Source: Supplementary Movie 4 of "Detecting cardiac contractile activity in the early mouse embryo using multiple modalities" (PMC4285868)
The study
The authors develop ways to image and measure contractile activity in the developing heart of cultured mouse embryos, using brightfield time-lapse, calcium dye imaging, image filters and atomic force microscopy.

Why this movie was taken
It compares raw and processed image data from one linear heart tube stage embryo. Left panel ("Brightfield"): the captured images, no fluorescent marker. Right panel ("Contrast"): the same frames after temporal normalization, where each pixel is rescaled between its own minimum and maximum over the whole sequence. Black or white there is relative to that pixel's own range, not a dye signal; stationary areas show incoherent noise, while moving areas change coherently, as large patches. Brightfield embryos came from Hex-GFP males crossed with CD1 females; no treatment is stated for this one. The printed clock runs from 0 to 8927 ms over 80 frames, about 113 ms apart. Scale bar 100 µm. The panels carry no anatomical labels.

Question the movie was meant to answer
Where in the field does tissue move, with what timing, and how does its visibility compare between the two panels?

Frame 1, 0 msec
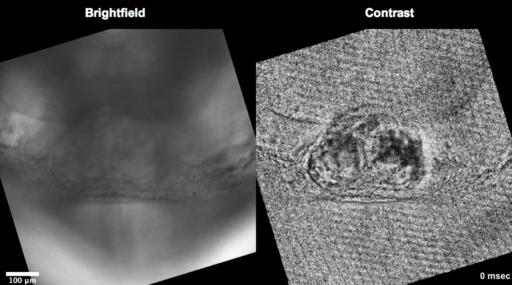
This is the heart of a mouse embryo at the linear heart tube stage, seen unlabelled through thick, scattering tissue. From other work, the tube at this stage is a thin myocardial wall around an endocardial lining, with cardiac jelly between them. Newly differentiated cardiomyocytes have immature sarcomeres. They are electrically coupled, so a calcium rise spreading from cell to cell shortens the wall almost as a unit; as the crescent fuses into a tube, these transients come to run from caudal to rostral (PMC5059139). There are no valves or mature conduction system yet. The movie asks where this wall moves and how regularly, over about nine seconds.

In brightfield the tube is barely distinguishable from the tissue around it. The darker tissue beyond one end is probably the head folds, and the straight edge at the other is probably the rim of the foregut pocket, which would make that end caudal, where the inflow limbs enter. Temporal normalization, which draws on the whole sequence, picks out a coherent two-lobed domain roughly 350 µm across on the midline, probably the myocardial tube, while most surrounding tissue remains incoherent noise. One lobe holds a large patch near its own minimum intensity and its outer border is near maximum, as expected if the wall is displaced as a sheet. Fine lines along the straight edge suggest that it also moves with the heart. A single frame cannot say whether the heart is contracted or relaxed, since dark is not itself a sign of contraction.

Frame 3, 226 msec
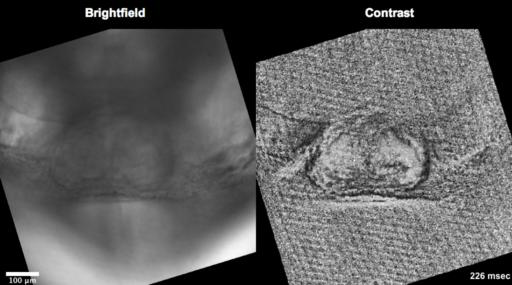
The heart tube moves as a mechanical unit within about 226 ms, probably relaxing and recoiling outward at the end of a beat. The lobe that was near its minimum intensity is now near its maximum across much of its interior, and its outer border has gone the opposite way. In brightfield, that lobe's dark margin moves roughly 25 µm away from the midline in its caudal half and less rostrally, so the border's reversal fits a wall edge moving outward rather than tissue changing density. As calcium is cleared from the cardiomyocytes and the cross-bridges release, elastic wall and jelly would re-expand the tube; a twist or focus shift remains possible.

The opposite lobe's interior lightened first, while this one was still mostly dark at 113 ms. That might reflect a conduction delay, but one intermediate sample cannot show it. Tissue along the tube's flank also changed coherently, and the straight edge shifted about 4 µm toward the tube, as if the heart had been displacing it caudally and is now letting it return. More distant tissue stayed mostly noise.

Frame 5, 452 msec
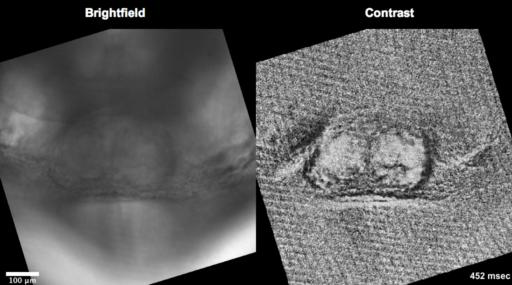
The heart tube is finishing the movement it began earlier, easing into what is probably its relaxed position rather than starting a new beat. Between 226 and 452 ms the interiors of both lobes approach their maxima more uniformly, while the outer wall of the lobe that reversed stays near its minimum as a thicker, more continuous band. Nothing reverses direction, and the change is smaller than in the preceding 226 ms.

A fast phase followed by slow settling would fit cardiomyocytes that have largely released their cross-bridges, with residual calcium clearance and viscous drag from jelly and attached tissue slowing the last recoil. A held contraction would look similar, so the next rapid reversal must decide.

The midline between the lobes now stands out as a dark seam, perhaps a fold or shared inner boundary. Flanking tissue folds on both sides also shift coherently, consistent with passive loading through their attachments to the heart; brightfield barely shows any of this.

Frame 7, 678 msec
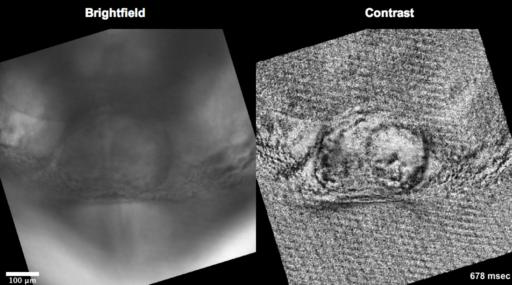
The heart tube is probably starting a new contraction, and its two lobes do not move together. Almost nothing changed until 565 ms. Then, within one 113 ms sampling step, much of the lobe that had lightened first earlier drops toward its minimum and its dark outer margin lies closer to the midline. The other lobe's interior stays near its maximum and its border is still dark, but its caudal outer corner has begun to darken. The pause followed by an abrupt reversal favours the preceding state being rest rather than held contraction.

The same lobe now leads both movements, which strengthens the earlier idea of a conduction delay. Probably a calcium rise is spreading through coupled cardiomyocytes, and those reached first are already shortening. The change beginning caudally in the second lobe would fit activation arriving from the inflow limbs on both sides, one slightly before the other. One lobe tilting or being pulled before the other would look similar.

The flanking folds and the straight edge change coherently in the same step. The edge shifts about 4 µm away from the tube, so the heart seems to displace it caudally rather than draw it in. Brightfield shows only slight shifts there.

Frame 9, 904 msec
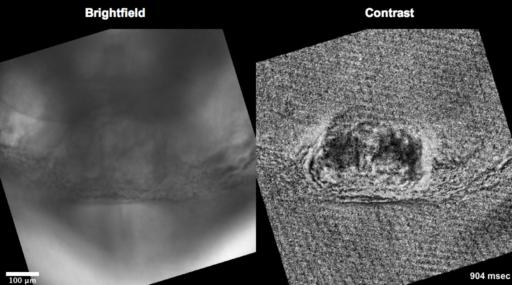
The contraction has now spread through the second lobe, so the whole tube is probably near peak shortening. The leading lobe deepened toward its minimum by 791 ms, when the lagging lobe had darkened most along its outer margin and only partly inside. By 904 ms both interiors are largely dark. The lagging lobe's border has flipped from minimum to maximum, and in brightfield its dark margin lies closer to the midline, as expected if the wall is drawn inward.

The lag between lobes is about one sample or less, in the same order as the earlier movement, which supports activation spreading through coupled cardiomyocytes. Mechanical pull between lobes could add to it, and 113 ms sampling is too coarse for a conduction speed. The pattern comes close to that at 0 ms, but there the leading lobe and the straight edge had already partly recovered. The cycle is therefore probably a little longer than 0.9 s, pending further beats.

The straight edge lies farthest from the tube at 791 ms, about 7 µm beyond its resting place, and is still almost as far at 904 ms, so it follows the heart's displacement. The texture of the flanking folds is most coherent at 678-791 ms and fades by 904 ms.

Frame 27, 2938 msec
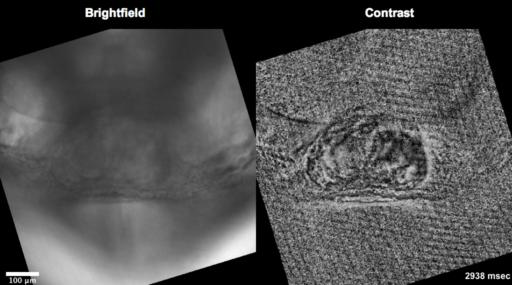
The heart tube has relaxed from the 904 ms contraction, completed one further beat, and is now starting to relax from the next, with its two lobes again out of step. In the intervening beat the leading lobe darkened at 1582 ms while the lagging lobe stayed at its brightest, both were dark by 1808 ms, and both had largely lightened again by about 2150 ms. Both then rested until 2373 ms. At 2486 ms the leading lobe's caudal outer part and the straight edge had just begun to change, and most of that lobe had darkened by 2599 ms. The lagging lobe followed by 2712 ms, its border flipping as before. Now the leading lobe has partly lightened while the other is still largely dark.

Onsets in the leading lobe's interior near 678, 1582 and 2599 ms give two cycles in about 1.92 s, so the period is near 0.96 s. Such regularity suggests a stable pacemaker group. Repeated order at both shortening and relaxation supports delayed activation of coupled cardiomyocytes, although pull between lobes is not excluded.

The straight edge takes opposite values at contraction and rest in each beat, as expected if the heart displaces it passively. Brightfield shows these shifts only faintly.

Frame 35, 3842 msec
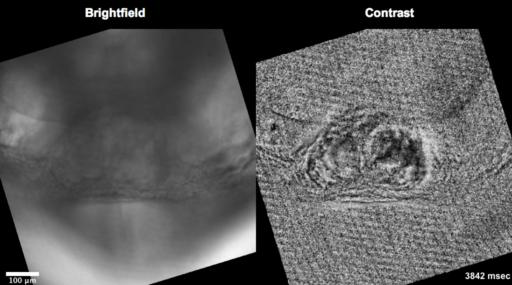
The heart tube has completed one more cycle and is relaxing again in the same order, with the leading lobe about half recovered while the lagging lobe is still near its minimum. The leading lobe's interior had lightened substantially by 3051 ms, with the lagging one slightly behind, and both stayed near their maxima at 3277-3390 ms, probably the resting interval before the next pacemaker discharge. At 3503 ms the leading lobe's caudal outer part had already darkened while the lagging lobe was untouched. By 3616 ms the leading lobe was nearly at its minimum and the other only partly there, and by 3729 ms both were dark and the outer border had flipped. The same lobe therefore shortened first again, starting at its caudal end.

This directly followed cycle supports the 0.96 s estimate. The leading lobe is about as far recovered as at 2938 ms, but the lagging lobe's border is still close to its contracted value, whereas it had nearly returned then. Relaxation is therefore slightly less advanced after 904 ms, as a period a little longer than that predicts.

The lagging lobe's later recovery probably reflects later activation, though longer-lasting calcium or tension there could contribute. Brightfield still barely reveals the difference.

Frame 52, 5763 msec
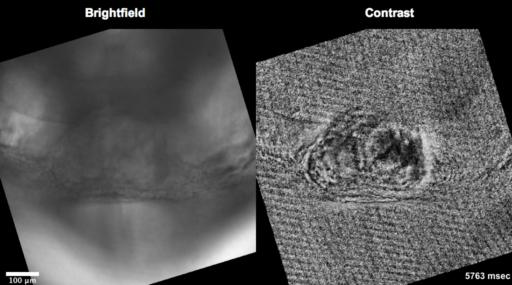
The heart tube has beaten twice more and is again caught in early relaxation: the leading lobe is partly recovered while the lagging lobe and its outer border still look contracted. In the first of these beats the leading lobe was already largely dark at 4520 ms, and the lagging lobe reached its minimum only at 4746 ms, when the leader was starting to recover. Both lobes had relaxed by 4972 ms and rested until 5311 ms, with only slight settling. At 5424 ms the leading lobe began darkening from its caudal, outer part, and by 5650 ms both were dark. The lobe order is unchanged, which supports activation spreading through coupled cardiomyocytes.

At the 5424 ms onset the lagging lobe's interior was slightly brighter than at rest, but a dark rim had closed around its midline side, its caudal outer corner had begun to darken and the straight edge was already reversing. The leading lobe's shortening probably strains its neighbours before most of the second lobe contracts, so conduction and passive pull likely both contribute.

Relaxation at 4859 ms was slightly further along than at 3842 ms, whereas now it is slightly less advanced after 1921 ms. These differences are within the sampling interval, and the onsets keep the period near 0.96 s with no clear drift in rhythm.

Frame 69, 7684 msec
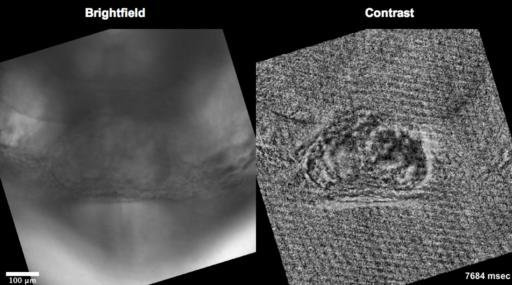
The heart tube has beaten twice more in the same rhythm and is again in early relaxation, with the leading lobe about half recovered and the lagging lobe still darker inside. In the first beat the leading lobe darkened at 6441 ms while the lagging interior stayed bright, and both were dark by 6554-6667 ms. Both rested near their maxima from 7006 to 7232 ms. At 7345 ms the leading lobe again began shortening at its caudal, outer part, while the lagging lobe stayed bright within a dark rim. Both were dark by 7458 ms and darkest at 7571 ms.

This repeated starting place lies beside the probable foregut rim, where the inflow limbs should enter, so activation may reach the tube there from an inflow pacemaker region. That would agree with the caudal-to-rostral calcium transients reported once the tube forms (PMC5059139), though pull from unseen tissue is not excluded.

Relaxation is now slightly further along than at 5763 ms, 1921 ms ago, and the straight edge is closer to its resting pattern. Such small phase differences lie below the sampling interval. The seven cycles since 678 ms average 0.95-0.96 s, so the rhythm has not drifted.

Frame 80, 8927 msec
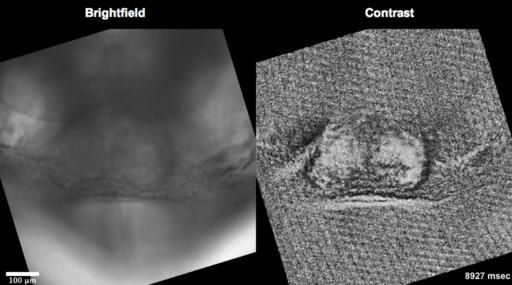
The heart tube has completed one more beat and ends the movie settling into rest. Both lobes rested from 8023 ms until 8249 ms, when the leading lobe's caudal outer part had just begun to darken. By 8362 ms the leading lobe was largely dark, while the lagging lobe had darkened mainly along its caudal, outer margin. The leading interior was darkest at 8475 ms and the lagging one at 8588 ms, when the leader was already recovering. They lightened in the same order and neared their maxima by 8814 ms.

Shortening therefore takes about 226 ms or less at any one place, and most of the recovery takes about 280-340 ms, followed by slower settling. The slower recovery probably reflects gradual calcium clearance by immature sarcoplasmic reticulum and membrane transporters, plus viscous recoil, although displacement alone cannot separate these.

This shortening is further along than at 7345 ms, whereas relaxation at 8588 ms is less advanced than at 7684 ms. The latest cycle thus lasted between 0.90 and 1.02 s, consistent with the earlier average and steady pacing. The flanks and straight edge reversed with shortening and returned, as expected of tissue the heart displaces passively, which brightfield barely shows.

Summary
The linear heart tube beat spontaneously and regularly. Cardiomyocytes in its two lobes probably shortened as a calcium rise spread through coupled cells, then relaxed as calcium fell and the wall recoiled. The movie opens in early relaxation (0 ms), and the tube had settled into rest by 452 ms. Nine later contractions follow, with the leading lobe's interior darkening near 678, 1582, 2599, 3616, 4520, 5424, 6441, 7345 and 8362 ms and its caudal outer part up to one frame earlier. Intervals are eight or nine frames, giving a mean of 0.96 s, about 63 beats per minute, close to the roughly 60 per minute reported for the late cardiac crescent (PMC5059139). Shortening took about 226 ms or less and most of the recovery about 280–340 ms, with slow settling and rest filling the remainder. In all nine beats the same lobe shortened first, on average by about 55–85 ms, less than one sampling interval, and it also relaxed first. The tube was close to rest again by 8927 ms, with no drift in rhythm or pattern. Neither calcium nor force was measured.

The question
The movie answers this clearly for place and beat timing, but only partly for how contraction spreads. The strongest movement lies in the two-lobed heart tube: in each contraction its lateral walls move toward the midline, by up to about 30 µm in the lagging lobe's caudal half, while its rostral border hardly moves. The flanking folds move with it, and the straight edge, probably the rim of the foregut pocket, shifts about 8 µm caudally, away from the tube. Early relaxation at 0, 2938 and 5763 ms contrasts with rest at 452 and 8927 ms, and the kymograph shows the 0.96 s repeat. In brightfield the wall's shift is real but low in contrast and easily missed, whereas normalization makes the moving domains obvious. However, normalization rescales small and large movements alike, so amplitude must be read from brightfield, and 113 ms sampling barely resolves the lag between lobes.

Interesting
1. The same lobe led all nine beats, and shortening began at its caudal outer end, beside the probable foregut rim where the inflow limbs enter; the lagging lobe also darkened from its caudal corner. Activation may enter from a dominant inflow pacemaker on one side, in line with caudal-to-rostral calcium transients reported once the tube forms (PMC5059139). The order is fairly certain, its electrical cause less so. Fast calcium imaging with the embryo's left and right recorded would test it, as would blocking contraction to remove mechanical pull.

2. Within the lagging lobe, the kymograph's dark bands slant: the caudal part nearer the straight edge darkens and recovers about one to two frames before the rostral part, in every beat, over roughly 100 µm. This could be a contraction wave that might propel fluid, or a tilt of the tube. The delay is fairly certain, its cause is not. Fast volumetric imaging with tracer beads would separate these.

3. In about six of the nine beats (for example frames 15 and 49), the interior of the lagging lobe brightens beyond its resting level just before darkening. The earlier-shortening tissue may stretch it or push jelly into it. This is tentative, since brightness is not strain; tracking labelled myocardial membranes would test it.

